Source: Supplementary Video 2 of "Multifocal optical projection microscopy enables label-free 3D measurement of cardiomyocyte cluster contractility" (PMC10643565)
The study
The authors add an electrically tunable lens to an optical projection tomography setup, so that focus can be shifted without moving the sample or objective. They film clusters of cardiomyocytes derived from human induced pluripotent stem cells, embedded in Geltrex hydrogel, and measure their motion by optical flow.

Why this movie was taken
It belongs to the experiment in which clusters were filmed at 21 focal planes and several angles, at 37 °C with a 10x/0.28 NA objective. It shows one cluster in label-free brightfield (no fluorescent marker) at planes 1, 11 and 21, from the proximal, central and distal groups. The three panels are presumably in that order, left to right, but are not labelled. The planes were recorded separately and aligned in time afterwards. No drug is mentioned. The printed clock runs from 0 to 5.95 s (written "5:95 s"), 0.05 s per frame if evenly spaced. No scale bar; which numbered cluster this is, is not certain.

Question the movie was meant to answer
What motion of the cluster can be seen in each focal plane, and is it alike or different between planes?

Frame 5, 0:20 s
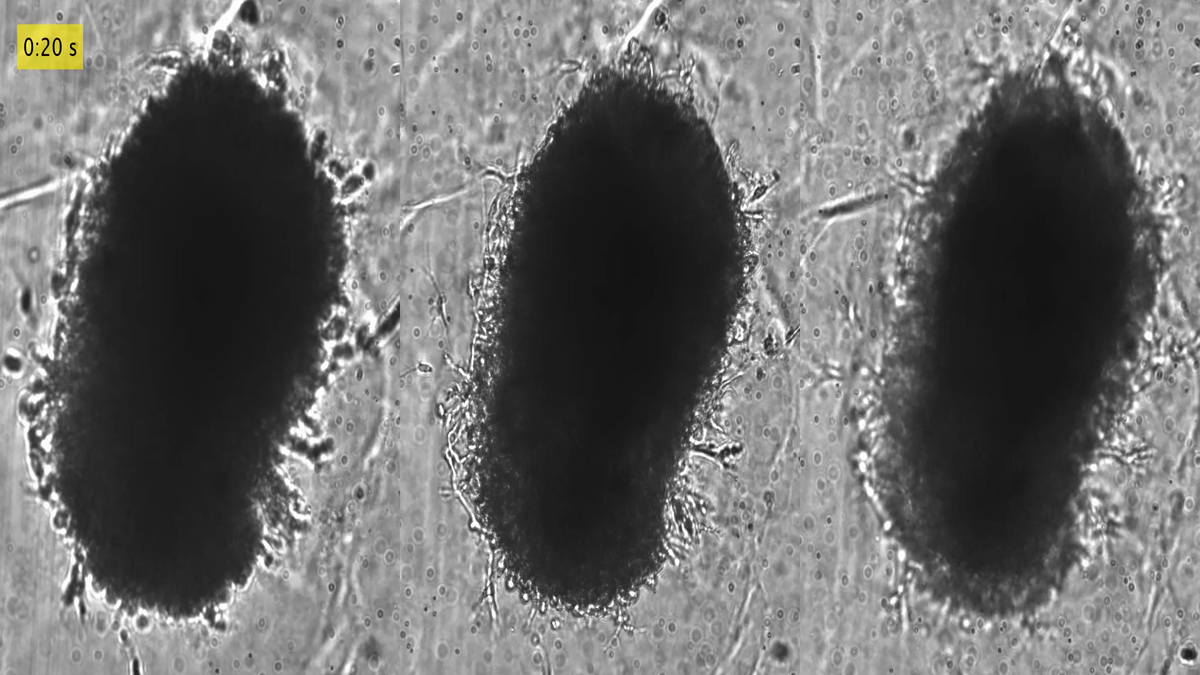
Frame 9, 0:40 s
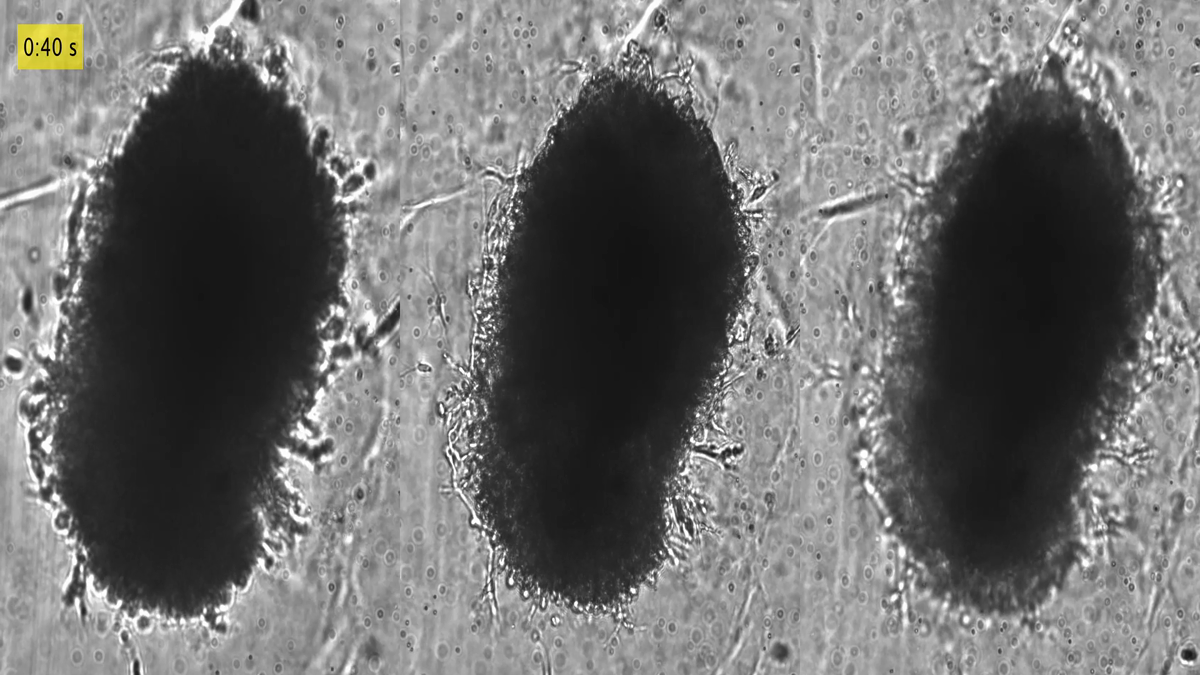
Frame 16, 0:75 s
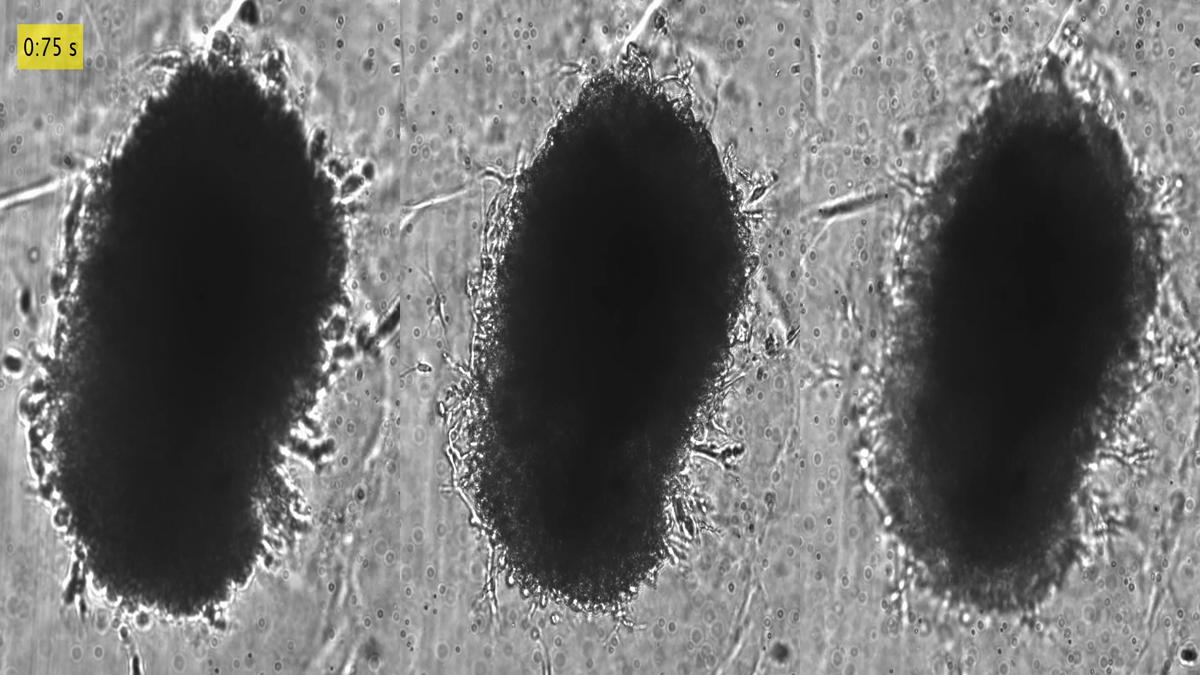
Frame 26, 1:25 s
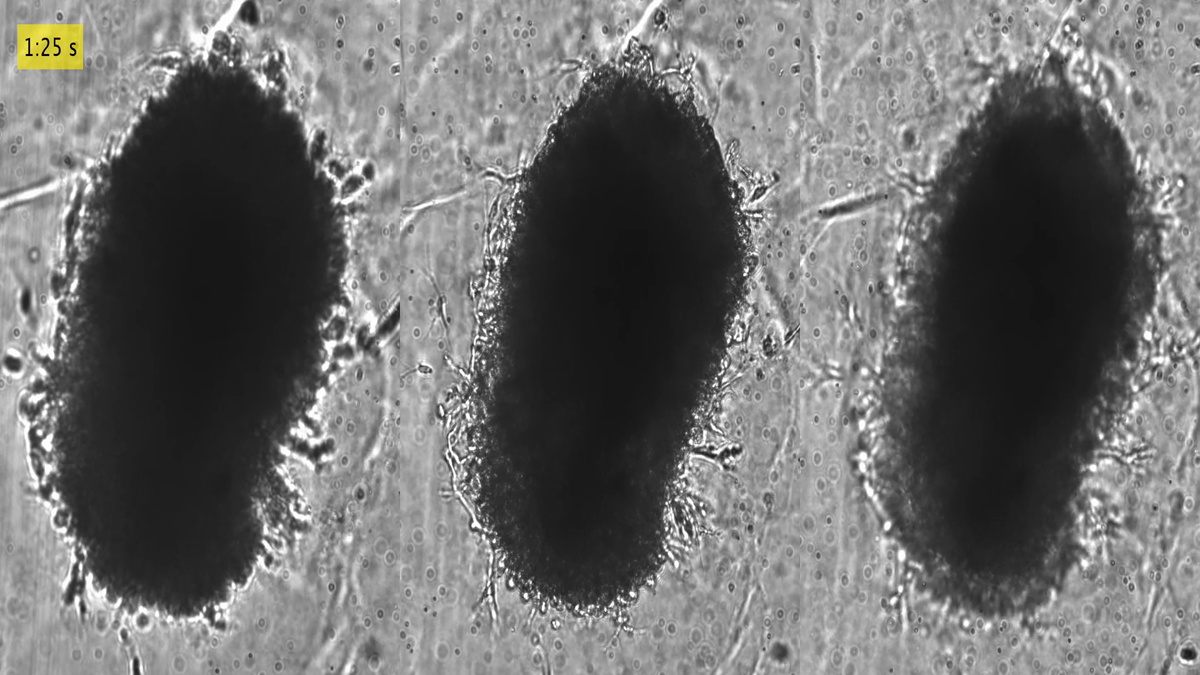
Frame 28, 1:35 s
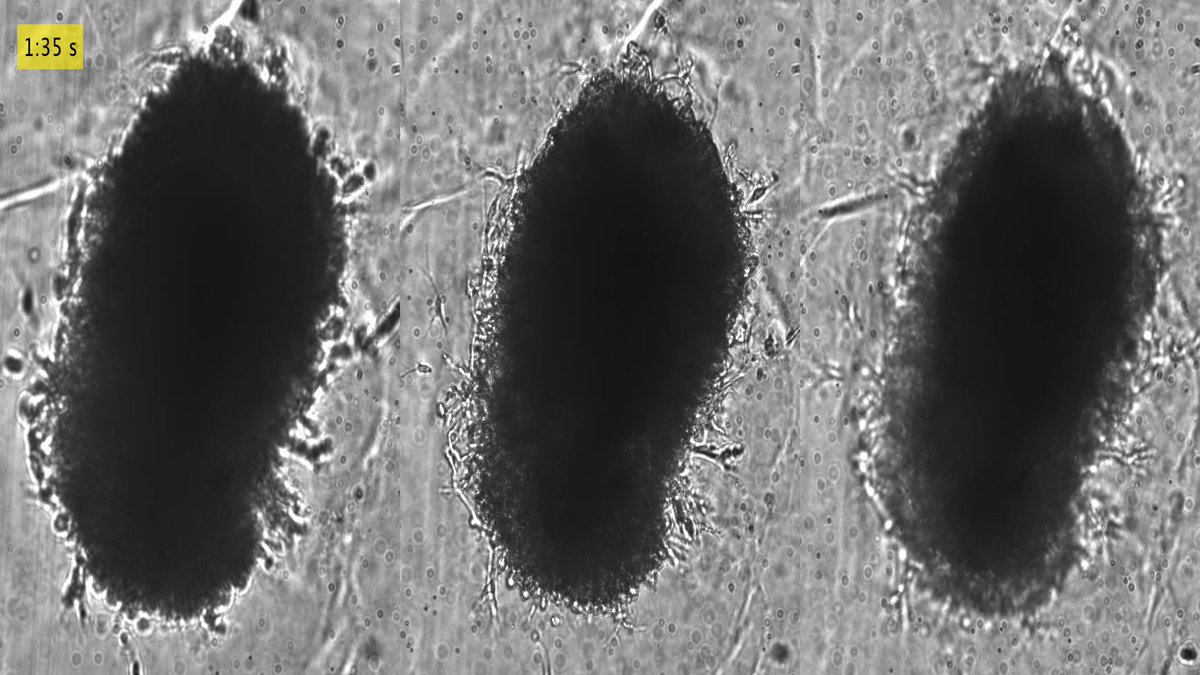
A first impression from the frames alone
Lower pole starts first but both poles recover almost together. The notes record the lower pole leading by about 0.03–0.05 s in every beat and plane, while recovery is almost simultaneous. A fixed image or alignment delay would affect both phases, so the asymmetry belongs to the contraction. One inference is that the cells activated first stay active slightly longer; an inverse relation between activation time and action potential duration is known in intact myocardium. An equally live explanation is mechanical: the lower end may be less restrained or take up slack sooner, and global elastic recoil then returns both ends together. The lead is at or below one frame, so its size is uncertain although its sign repeats.

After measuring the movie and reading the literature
Heart-cell clump lengthens when it beats, bottom first
At every measured beat this one clump of human heart cells narrows near its middle and gets longer, its lower end moving outward about 0.04 s before its upper end while both ends return almost together, so which end moves first does not show which end contracted first.

The timing claim holds for this one cluster. In all three planes the lower end moves before the upper, and the two return almost together. Over the rim the upper end lags by 36-38 ms at half-rise and 5-8 ms at half-fall. At the polar caps the rise lag is positive in 29 of 29 beats over five recordings, 43 ± 5 ms, and the fall lag is -10 ± 6 ms. An artificial 36 ms delay is recovered in both phases, so the measure is not blind to recovery lag. Two further angles repeat it. A rounder cluster in Video 4 does not: its onset and recovery times vary together around the rim. That makes one of two clusters.

What the first reader missed is direction. The poles do not pull in at the beat; they move out. Edge thresholding, independent of optical flow, shows both ends moving outward while the body narrows near mid-length. So pole motion is not a clock for local contraction, and neither 'lower cells first' nor 'slack taken up first' follows from it.

What drives the lead is less sure. Against rest-window nulls, the lower lobe widens as it lengthens in 17 of 17 beats here and 6 of 6 at 45°, but only 2 of 6 at 90°. The upper half first shortens in 12 of 12 beats at 45° and 90°, but in only 3 of 17 here. A lobe growing both wider and longer looks filled, not squeezed. Yet no squeeze elsewhere clearly precedes it: mid-upper narrowing follows the lower pole in 29 of 29 beats, and in plane 1 no flank segment leads it in any of 5. I put passive inflation of a not-yet-contracting lower lobe at about even odds. Early activation of lower cells, or oblique contraction low on the flank, remain open. Nothing electrical was recorded, the interior is opaque, and frames are 50 ms apart.

The paper does not report or plot this. It averages one directional signal per plane and shows magnitudes. The nearest work opened is on hiPSC sheets, where contraction order departs from electrical order (PMC7511828); a ventricular parallel is early shortening followed by stretch (PMC10716988). The principle is known. What is left as new is the 3D case: outward poles, an onset lag, and almost no matching recovery lag. The practical caution is that the end moving first in such videos need not be the end that fired first. Fast calcium imaging with pacing from each pole would settle it.

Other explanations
1. Lower cells activate first and stay active longer (first reader's electrical reading), about 18%. For: lower pole moves first and for 235 against 182 ms; flank narrowing does not clearly precede it; inverse activation-duration coupling is known, strong in rat and weak in pig (PMC3792354). Against: the pole moves outward and its lobe widens, so its motion is not local inward contraction; Video 4 lacks the asymmetry.

2. Lower lobe or its right flank contracts first with oblique or internal fibres, lengthening itself, about 17%. For: at 0° the earliest inward segment is low on the right flank (0.55-0.75 of length). Against: mean width of the lobe increases then, 23 of 23 beats at 0° and 45°; at 90° this is not established (2 of 6).

3. Lower end less restrained or taking up slack, then shared recoil (first reader's mechanical reading), about 10%. For: common recovery. Against: the ends are pushed out, not pulled in. Unequal gel restraint to outward motion is not excluded.

4. Rigid shift or rolling shutter, under 3%. A fixed row delay would lag both phases equally, and the control shows that it would be seen.

5. Aliasing or flow bias, about 2%. Same sign in 29 of 29 beats; edges agree on direction.

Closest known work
PMC7511828 (opened), nearest: flat hiPSC-cardiomyocyte sheets, field potentials with motion vectors at 150 Hz. Spontaneous excitation crosses one way but contraction starts at several sites out of electrical order; relaxation spreads from the centre, which may be passively stretched. Same: motion order need not be activation order; contraction and relaxation patterns differ. Left as new: a free 3D two-lobed cluster, outward poles, onset lag without matching recovery lag.

PMC10716988 (opened): early-activated ventricular wall shortens, then is stretched. Similar to the upper half at 45° and 90°; whole ventricles.

PMC3792354 (opened): activation time against action potential duration, slope -1.03 rat, -0.26 pig; no mechanics.

PMC10965069 and PMC11838751: seen in search only, not opened. PMC10643565 is the source.

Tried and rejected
Library optical flow returned nothing and was replaced. A first width measure failed at end levels and was replaced by contour levels. 'Upper half shortens first in 29 of 29' was withdrawn: a window minimum is biased negative, and against a rest-window null only 15 of 29 beats pass, 12 of them at 45° and 90°. 'Lobe widens in 29 of 29' was narrowed to 25 of 29. 'Mid-body squeeze precedes the pole' was not supported. Pixels were not converted to micrometres. Seven searches found no pole-to-pole timing in cardiac clusters; that is not proof of absence.

